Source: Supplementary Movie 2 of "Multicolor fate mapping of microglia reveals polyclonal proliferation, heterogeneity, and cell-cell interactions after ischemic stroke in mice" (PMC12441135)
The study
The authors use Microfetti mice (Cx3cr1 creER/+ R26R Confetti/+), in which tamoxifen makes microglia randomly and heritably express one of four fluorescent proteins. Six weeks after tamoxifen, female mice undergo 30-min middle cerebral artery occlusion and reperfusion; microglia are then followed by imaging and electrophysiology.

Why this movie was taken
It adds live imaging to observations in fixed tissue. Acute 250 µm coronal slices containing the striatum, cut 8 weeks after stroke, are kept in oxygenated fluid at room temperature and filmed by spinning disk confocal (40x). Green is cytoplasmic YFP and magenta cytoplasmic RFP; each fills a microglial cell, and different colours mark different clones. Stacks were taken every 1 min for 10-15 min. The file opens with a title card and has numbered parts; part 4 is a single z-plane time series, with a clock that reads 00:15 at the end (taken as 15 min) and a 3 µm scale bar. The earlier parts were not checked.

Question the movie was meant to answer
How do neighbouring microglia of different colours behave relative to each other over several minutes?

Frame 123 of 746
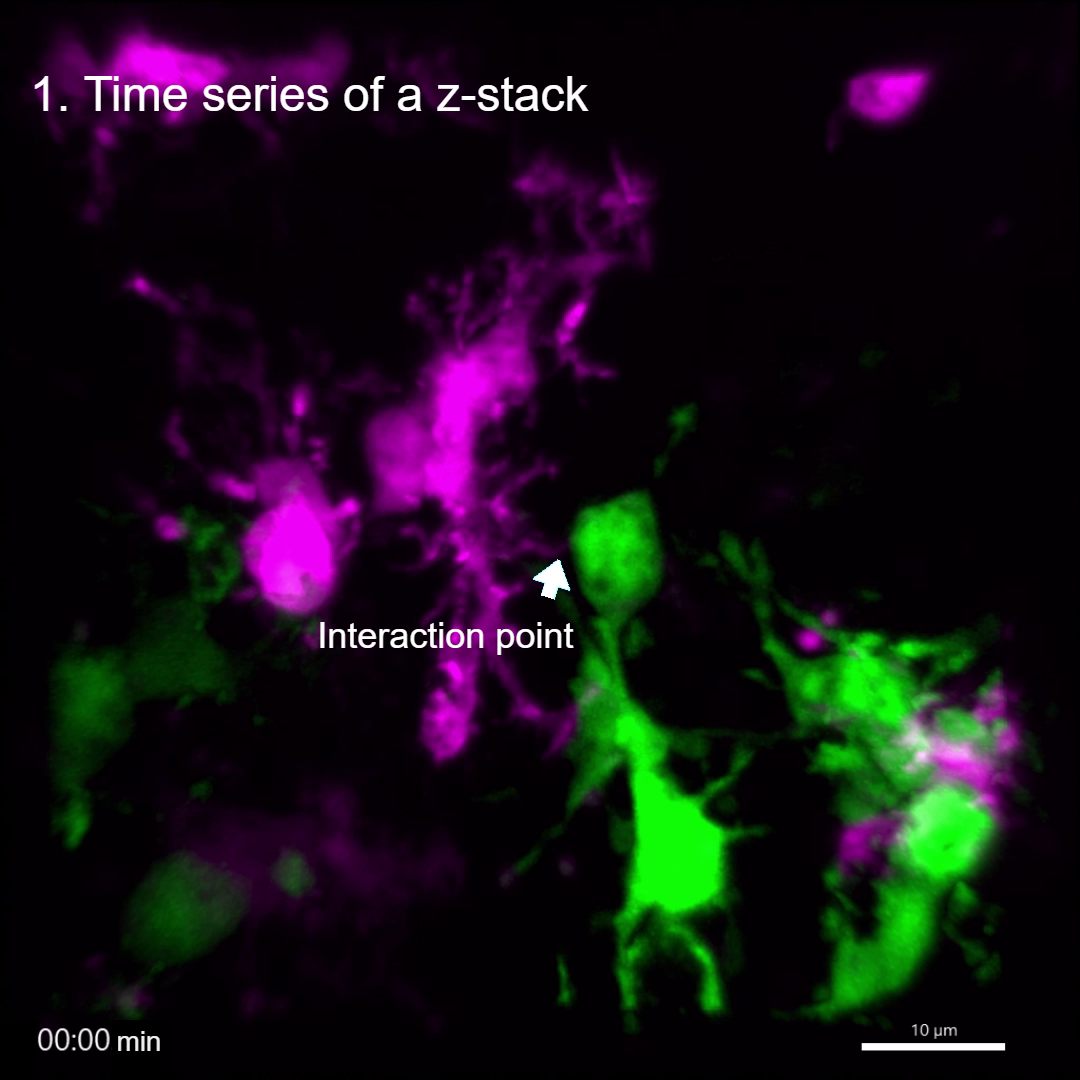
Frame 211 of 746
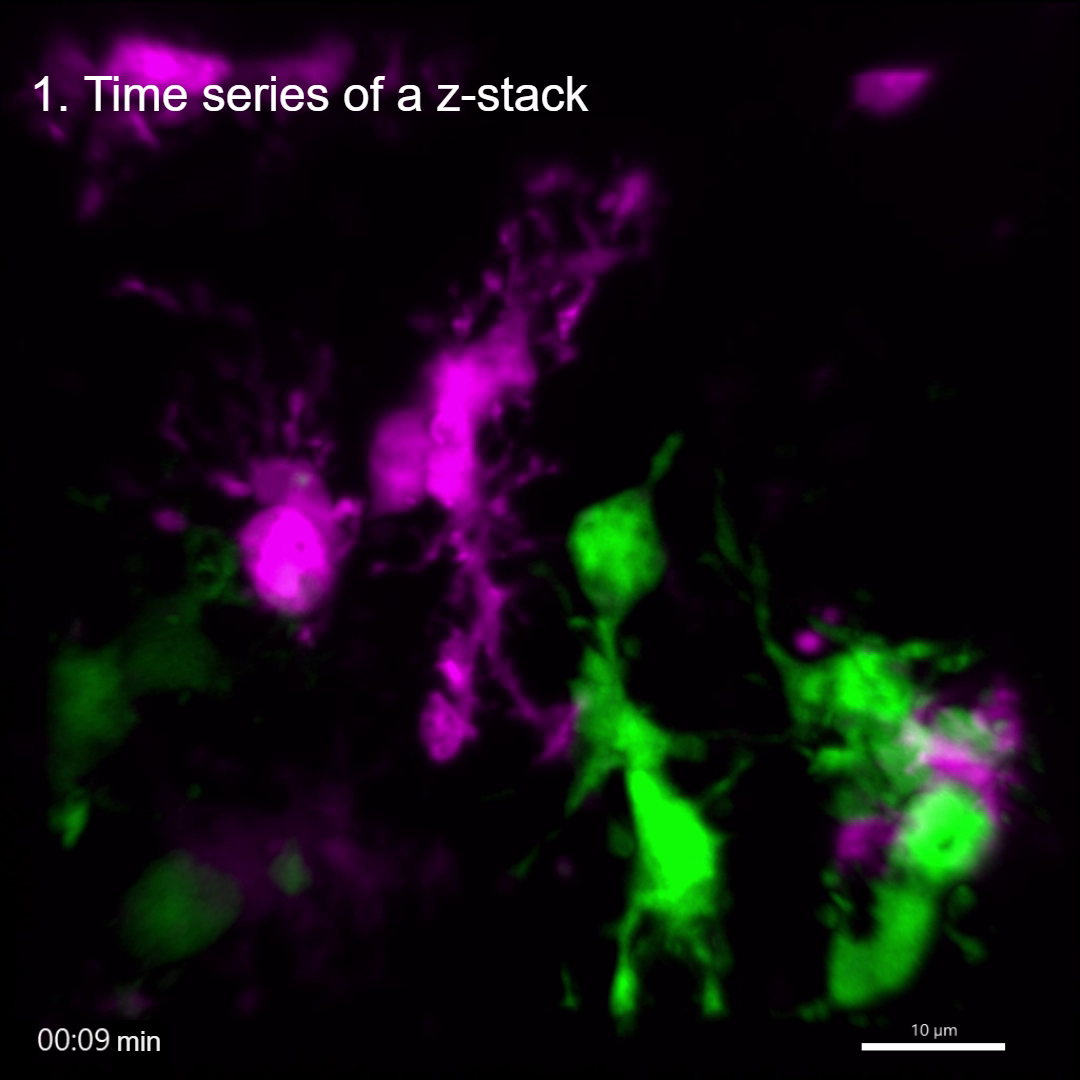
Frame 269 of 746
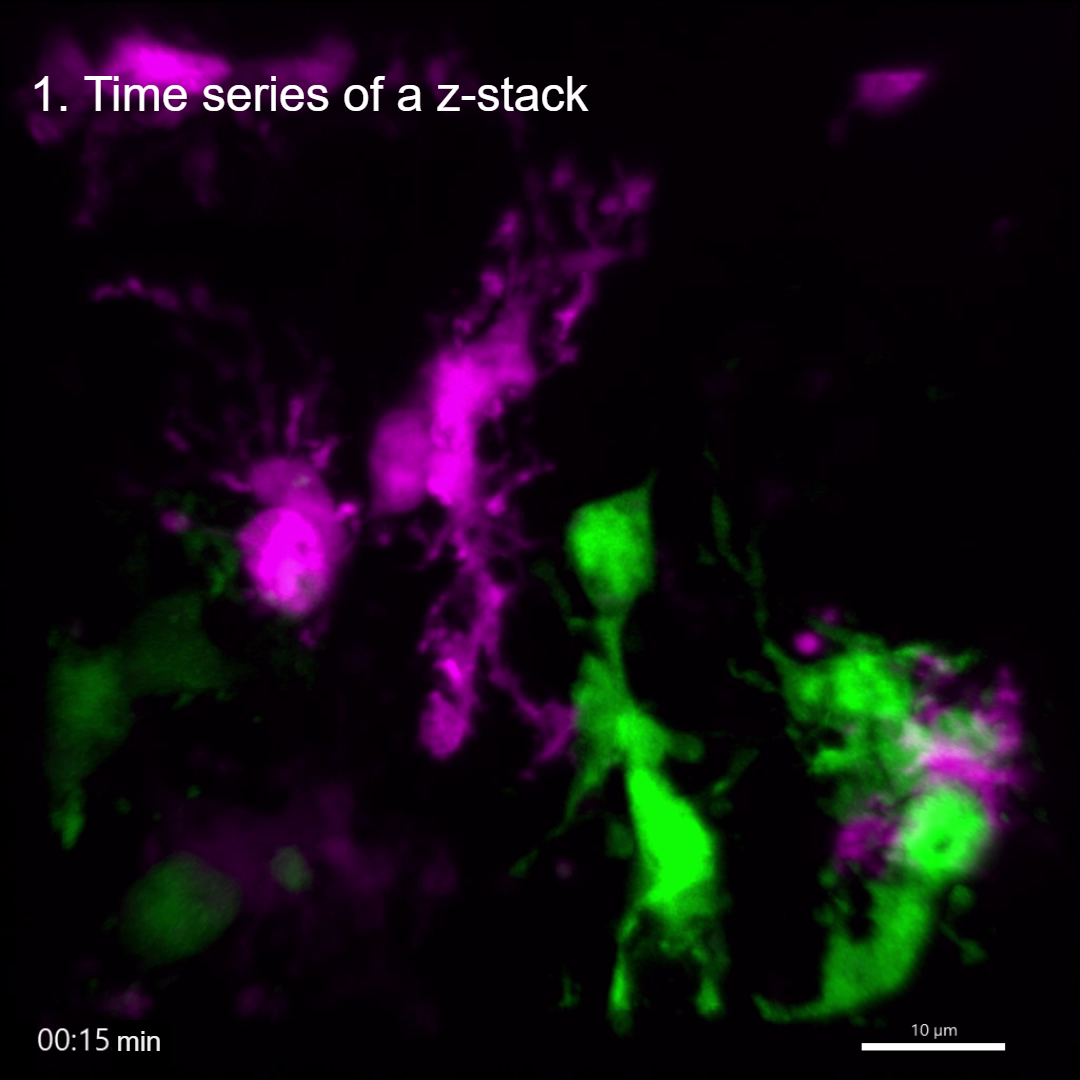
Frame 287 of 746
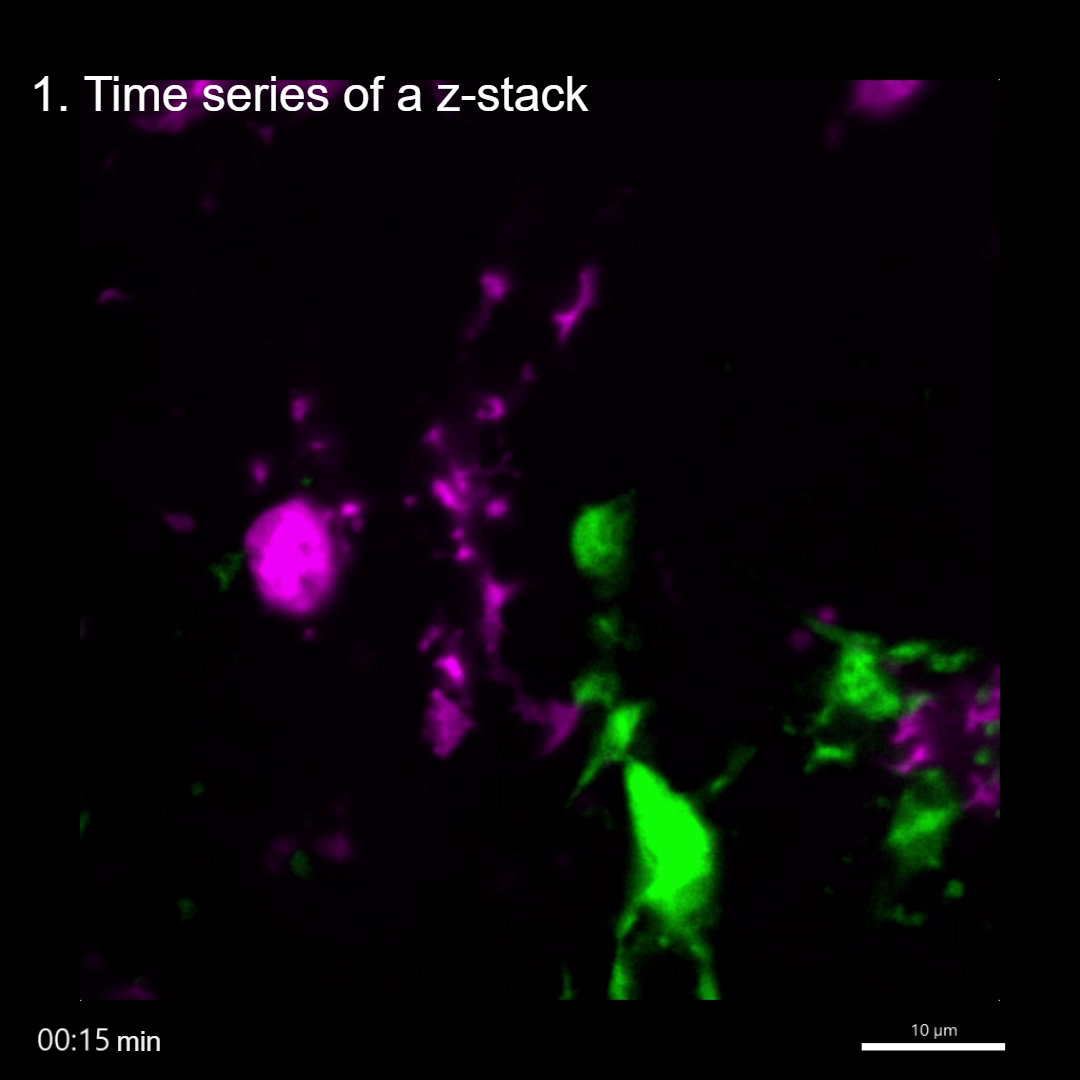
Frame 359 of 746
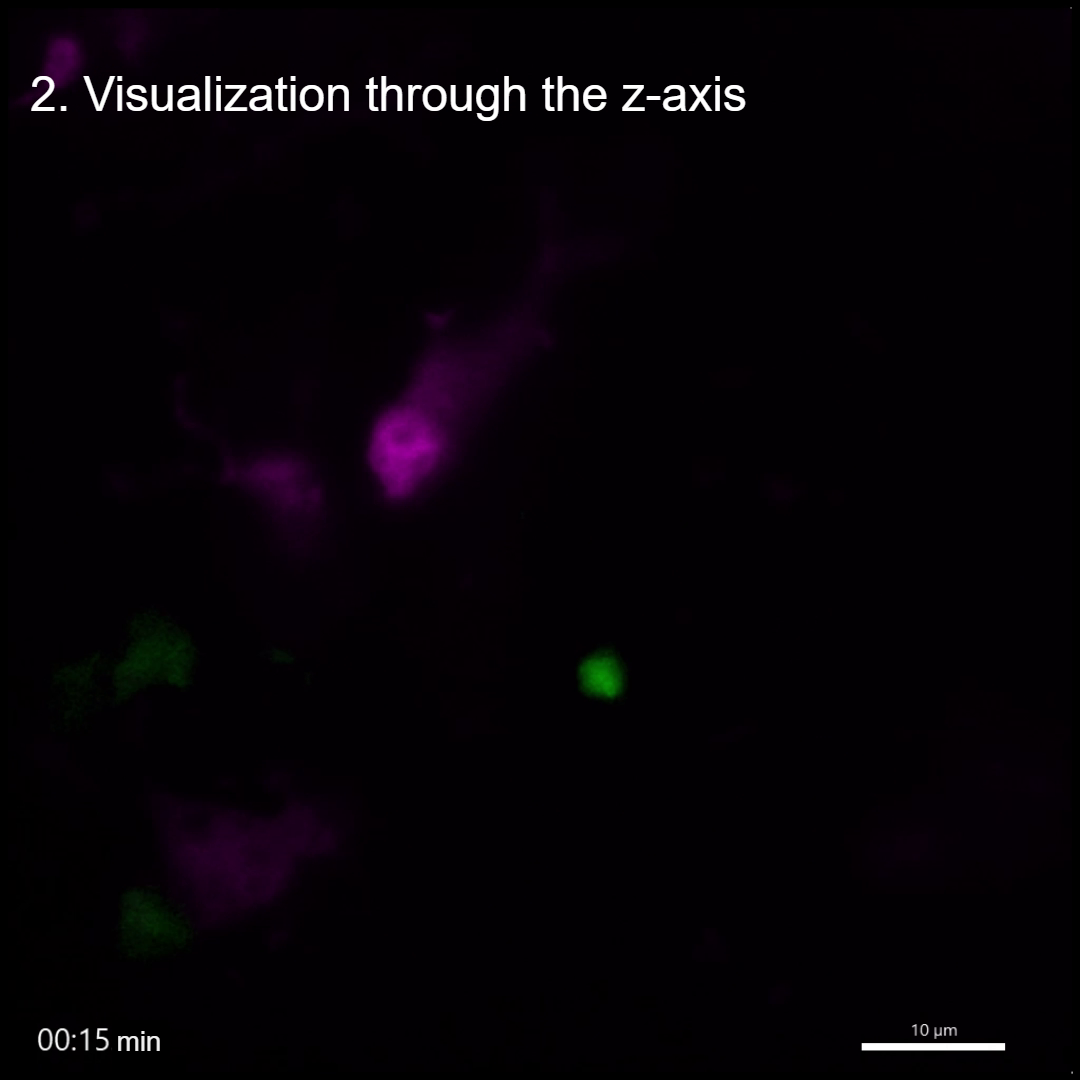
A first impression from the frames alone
Very thin, nearly straight YFP strand that may bridge two same-label microglia. Seen: a faint YFP line leaves the flank of the lower YFP cell and, in several stack frames from the start, appears to cross about 10 µm of dark space to the cluster. A faint line at the same place recurs in the depth and zoom planes. It stays almost straight while thicker side projections nearby shorten. Established: thin intercellular bridges between microglia have been reported in other work. Inference: this could be a nanotube-like link, perhaps a remnant of division or a new connection between possible sisters, so two post-stroke cells might share cytoplasm at a distance. It is near the detection limit, and end-to-end continuity is not proven.

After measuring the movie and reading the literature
Thin strand spans two same-colour microglia
In one brain slice eight weeks after stroke, one thin fluorescent thread crosses about 6.5 µm between two same-colour microglia for the first ten minutes filmed, then kinks and develops small gaps; it is most simply a thin cell process, and whether the cells share cytoplasm through it was not tested.

What could not be tested comes first: nothing in this file can show whether cytoplasm passes along the strand, because both cells carry YFP. Raw stacks, bleaching and membrane labels would be needed. Everything below concerns one strand, one cell pair and one slice.

The first reader's faint line is real. With gain raised, a thin YFP line runs from a stub on the lower cell to the YFP part of the mixed cluster. The free gap is about 6.5 µm, shorter than the reader's 10 µm, and the apparent width of about half a micrometre is set largely by blur. Its signal is well above empty gap.

In projection it is joined end to end at 11 of 11 time points from 0 to 10 min, and again at 12 min; it is not joined at 11, 13, 14 and 15 min. Narrowing the search to leave out a nearby thick projection does not change the first ten minutes. A real cell neck passes the same test at 16 of 16 and a free-ended projection at 0 of 16. At two early time points the join is only just above black. Later the line kinks and shows empty runs of 0.4-1.5 µm.

In depth, at 15 min, the line tilts. Some single sections contain signal in 91-93 of 94 columns, though none is joined pixel to pixel. That makes chance overlap of unrelated processes at different depths unlikely, but does not separate one process from two that meet.

The simplest reading is an ordinary thin process, or two that meet, later thinning or withdrawing. Against it, the early strand shows no free tip. The late gaps are also weaker than they look: the strand dims, another thin process dims too, and the display is clipped to black. An open bridge is therefore possible but unsupported, and a division remnant is unlikely eight weeks after stroke.

Movie 4 has similar-looking same-label strands as well as free-ended ones, judged by eye; Movies 3 and 5 gave none clear, and Movie 1 cannot test it.

Fig. 6c shows the strand, unmarked, at 0 min; the paper's text as read discusses other contacts and reports no protein flow. PMC8527836, the nearest paper opened, already describes thin microglia-to-microglia connections that form and retract. What remains is one same-label example after stroke: observation confirmed, nanotube reading undecided and improbable.

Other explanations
1. Open nanotube with shared cytoplasm, about 8%. For: thin, near-straight, joined in projection at 11 of 11 early time points, nearly complete in single sections at t15. Against: late kink and interruptions; no transfer seen and none could be seen with one label. The authors report no fluorescent protein flow between contacting cells; how far that covers same-label pairs is unclear.
2. Division remnant, about 3%. For: same label. Against: 8 weeks after stroke, proliferation peak at 2 weeks; no midbody resolved; shared colour may be chance.
3. Two unrelated processes at different depths, about 7%. For: no section is joined pixel to pixel. Against: sections f317 and f447-449 contain nearly the whole line.
4. Camera or processing artefact, about 2%. Against: shape changes between acquisitions; follows depth; visible in Fig. 6c.

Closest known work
PMC8527836 (opened in passages), nearest: microglia form F-actin-positive connections of various length and diameter; untreated microglia in culture also have some; in vivo, processes connect to neighbours, then disconnect and retract. Same: thin links between microglia that can come and go. Different: α-synuclein model with transfer shown; no stroke or clonal colours.
PMC12441135 (source, opened): contacts between different-colour microglia in this same recording. Different: this same-colour strand is printed but not described in what was read.
PMC10195781 (abstract only): neuron-microglia nanotubes; says nanotube-like structures between microglia were reported.
Left as new: only one example of a same-label thin link 8 weeks after stroke, timed over 15 min. Searches 23, 25, 33, 34 found no such report, but cover open titles and abstracts only.

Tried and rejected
Two automatic traces slipped onto a thicker projection at many time points and were replaced by; a check still wanders onto it at some (path deviations 2-4 px), so connectivity in a check is the firmer measure. A swelling (x about 735 at t10, about 755 at t12) as moving cargo: not supported, since t11 between them is dim. Preferential fading of this strand: dropped, since another thin process also faded.

